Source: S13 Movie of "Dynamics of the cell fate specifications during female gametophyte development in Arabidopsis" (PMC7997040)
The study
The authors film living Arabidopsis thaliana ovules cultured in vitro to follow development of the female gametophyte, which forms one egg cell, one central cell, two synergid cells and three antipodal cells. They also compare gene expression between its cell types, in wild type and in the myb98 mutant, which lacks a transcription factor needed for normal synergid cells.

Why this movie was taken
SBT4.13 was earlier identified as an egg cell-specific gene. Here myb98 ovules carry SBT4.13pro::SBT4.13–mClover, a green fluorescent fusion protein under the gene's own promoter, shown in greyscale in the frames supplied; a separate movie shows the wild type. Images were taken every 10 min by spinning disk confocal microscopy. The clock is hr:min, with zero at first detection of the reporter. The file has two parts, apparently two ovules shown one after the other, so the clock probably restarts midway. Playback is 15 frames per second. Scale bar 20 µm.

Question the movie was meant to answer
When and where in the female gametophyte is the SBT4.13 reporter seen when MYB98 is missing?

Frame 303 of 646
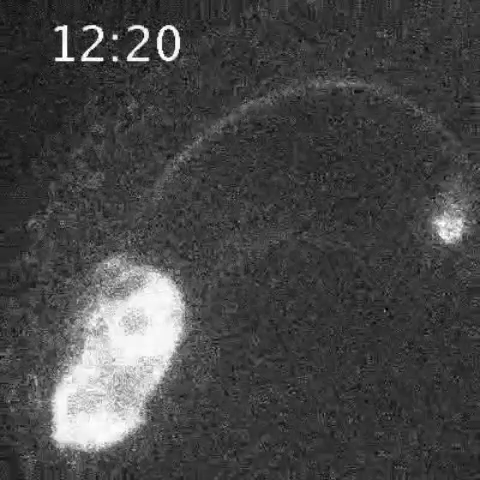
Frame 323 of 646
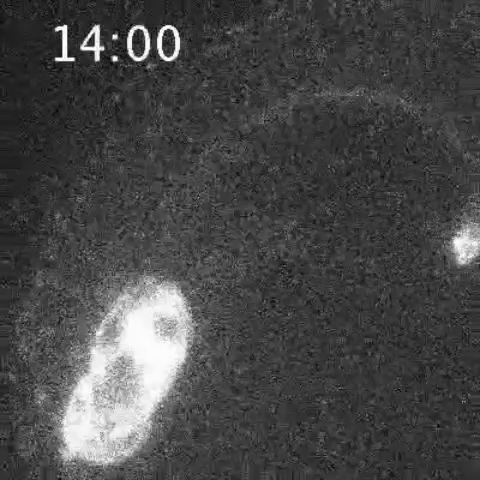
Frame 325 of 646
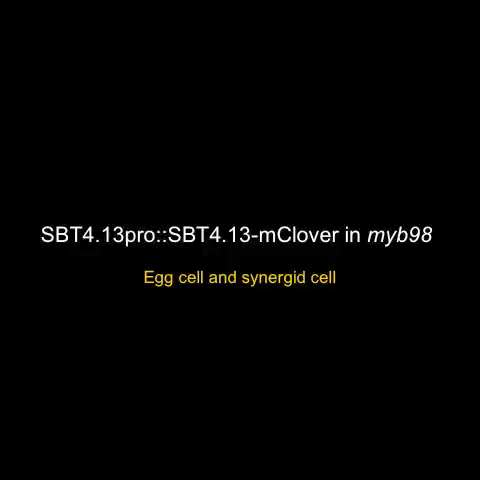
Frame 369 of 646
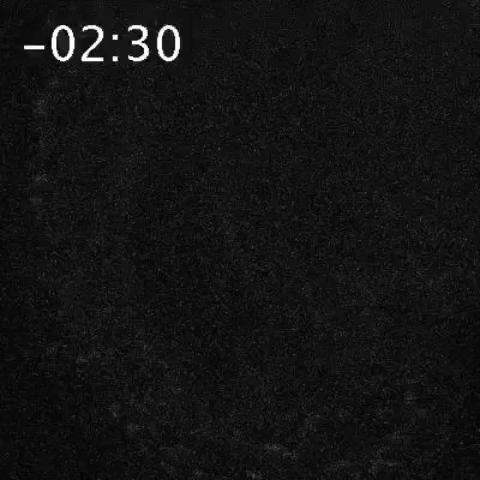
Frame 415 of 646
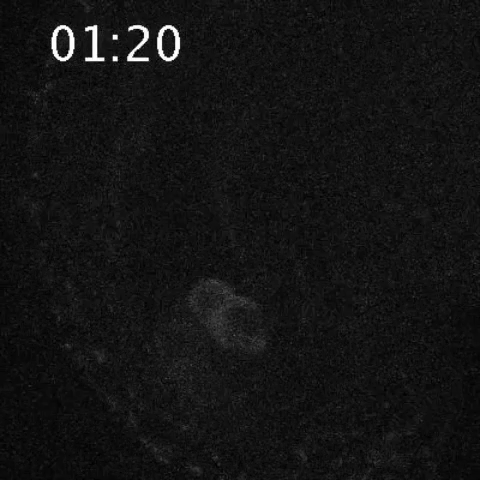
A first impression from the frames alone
The egg loses visible SBT4.13 reporter at about 11–14 h in both ovules, while the synergid side stays bright. Seen: in ovule 1 the labelled egg is a bright rim around a hollow to about 09:30. It is thinner at 10:50 and only a dim cap or flank from 12:20 to 14:00, while the adjoining cell mass stays at or near the display limit. In ovule 2 the egg rim weakens between 10:30 and 11:50 and is haze by 13:20–14:10, while the synergid side keeps brightening to 20:30. Notes treat these as separate focus problems, but the similar timing in two ovules is worth testing. The earlier notes report that the wild-type egg signal also falls after about 8–9 h. Inference: the mutant synergid may lack the timed decline the egg undergoes, so ectopic expression could be misregulated in both place and duration. Focus drift, sac rotation, saturation and a stable fusion protein remain alternatives.

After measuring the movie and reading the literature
Mutant egg dims while its converted neighbour stays bright
In two myb98 ovules the egg's SBT4.13 glow begins to fall about 8 to 10 hours after it first appears, and in the one ovule that can be followed to the end it fades out by about 14 hours while the neighbouring synergid that wrongly made the same protein stays bright.

What is missing comes first. No z-stack, membrane marker, unsaturated per-cell total or short-lived promoter reporter is available, so the cause of the fade, and any missing off-switch in the synergid, is untested. The counts are small: the egg signal begins to fall in 2 of 2 myb98 ovules, is followed to loss in 1 of 2, and a synergid still brightening afterwards is measurable in 1 of 2.

In ovule 2 the egg switches on first and a synergid follows within 1-2 h. The brightness step at the egg's outer edge falls from 56 at 10:30 to 13 at about 13:50. Over that span the edge does not widen or move inward. Defocus should widen it, and a cell leaving the plane would usually shrink in outline, so fading in place is the better reading. It is not airtight. The step had already dipped and recovered near 9:10, the synergid's edge widened slightly, and the one independent integument patch matched a little less well (0.60 to 0.53). A second patch overlaps the synergid and is withdrawn. The synergid held its brightness and was slightly brighter at 20:30.

In ovule 1 the egg flank halves between about 8:00 and 11:00. The cells then move, and the end cannot be read. Its synergid is too close to display saturation to judge.

The one wild-type SBT4.13 ovule shows a similar egg schedule: a peak near 9:50 and a 70% loss by 17:50, while the sac's arc loses about a fifth of its net signal. The egg fall is therefore probably ordinary for this reporter, not a myb98 effect. The mutant egg does fall faster and further.

The main rival is a failing or displaced mutant egg. In S14 the egg's EC1.1 area collapses as the converted synergid expands. There the egg shrinks while staying bright, whereas in S13 ovule 2 it dims within its outline. CDR1L2 still outlines the egg of the S11 ovule at about 15:40, on a clock that starts differently. Other wild-type egg reporters look steady in S10 and S7, although Fig 7A suggests some late CDR1L2 dimming.

The synergid could hold its signal because it keeps making the protein, or because it holds more or longer-lived protein. Nothing here separates these.

The nearest paper opened is the source itself. It reports the ectopic expression, but its figures stop at 6:20-8:10 and I found no mention of the decline in the passages read. Six searches found no published time course. What is left as new is a modest observation on timing from two ovules.

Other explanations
1. The original egg shrinks or is displaced in myb98 (about 20%). For: in S14 the cyan egg area falls from 1622 to 35 px and from 2298 to 73 px in the two planes by frame 226, while the converted synergid expands; the mutant S13 egg falls further than wild type. Against: at z -3 the S14 egg stays bright (mean about 130-160) while shrinking to 191 px at frame 214, whereas the ovule 2 egg dims within an outline that does not shrink. S14's planes also drift, so it is not decisive.

2. Focus drift or rotation (about 15% in ovule 2; a major contributor in ovule 1 after ~12 h). For: lateral drift, slight synergid edge blurring and one integument patch slipping from 0.60 to 0.53; real sac movement in ovule 1. Against in ovule 2: constant egg-edge sigma and position. A small internal z-shift cannot be excluded.

3. Quenching or dilution as the secreted protease enters an acidic vacuole or wall, or as the egg vacuole grows (about 10%). SBT4.13 is described as secreted into the ER (abstract). Untested.

4. Bleaching. Unlikely alone, since the neighbouring synergid does not fall, but it could speed loss once synthesis stops.

5. Saturation hides a synergid decline. Possible in ovule 1. Less likely in ovule 2, where the region mean rises from 50.6 to 60.3 between frames 569 and 645.

6. More, or longer-lived, protein in the synergid rather than longer expression. Open, and as good an account of the synergid side as a missing off-switch. Reviewers raised reporter persistence as a general caveat.

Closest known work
Nearest paper opened: PMC7997040, the source. Same reporter, mutant and movie, and it already reports ectopic SBT4.13 in one synergid. New here: the egg's later fall, its match to the wild-type movie, and the synergid's failure to fall alongside it.

Abstracts only, not opened:
- PMC7037345: SBT4.13 over-expression and secretion into the ER; no egg timing.
- PMC10200956: cis-element for synergid MYB98 expression; not egg genes.
- PMC8976062: synergid cell death; not egg reporters.

Bleckmann and Dresselhaus 2016, cited as the source for SBT4.13 egg expression, was not opened. Six searches showed no time course of SBT4.13 in egg cells. They cover titles and abstracts of open papers, so absence is weak evidence.

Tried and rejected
- Fixed-box egg mean alone: floor of 23-30, probably synergid haze; edge-step fit added.
- Top-edge gradient: noisy.
- Bottom integument patch as a focus control: overlaps the synergid's lower edge, withdrawn.
- Ovule 1 flank fit from frame 293 on, and at 281: locks onto another boundary.
- Wild-type edge fit: 172 (frame 208) to 58 (304), but up to 79 at 316 with a wider edge; box integral preferred.
- Right lower lobe of ovule 2: fit jumps between boundaries.
- S14 wall brightness as a z control: contaminated by the growing synergid.
- A general fading of egg reporters in culture: not seen by eye for CDR1L2 in S10 or EC1.1 in S7, but their clocks start differently and Fig 7A shows some late CDR1L2 dimming.

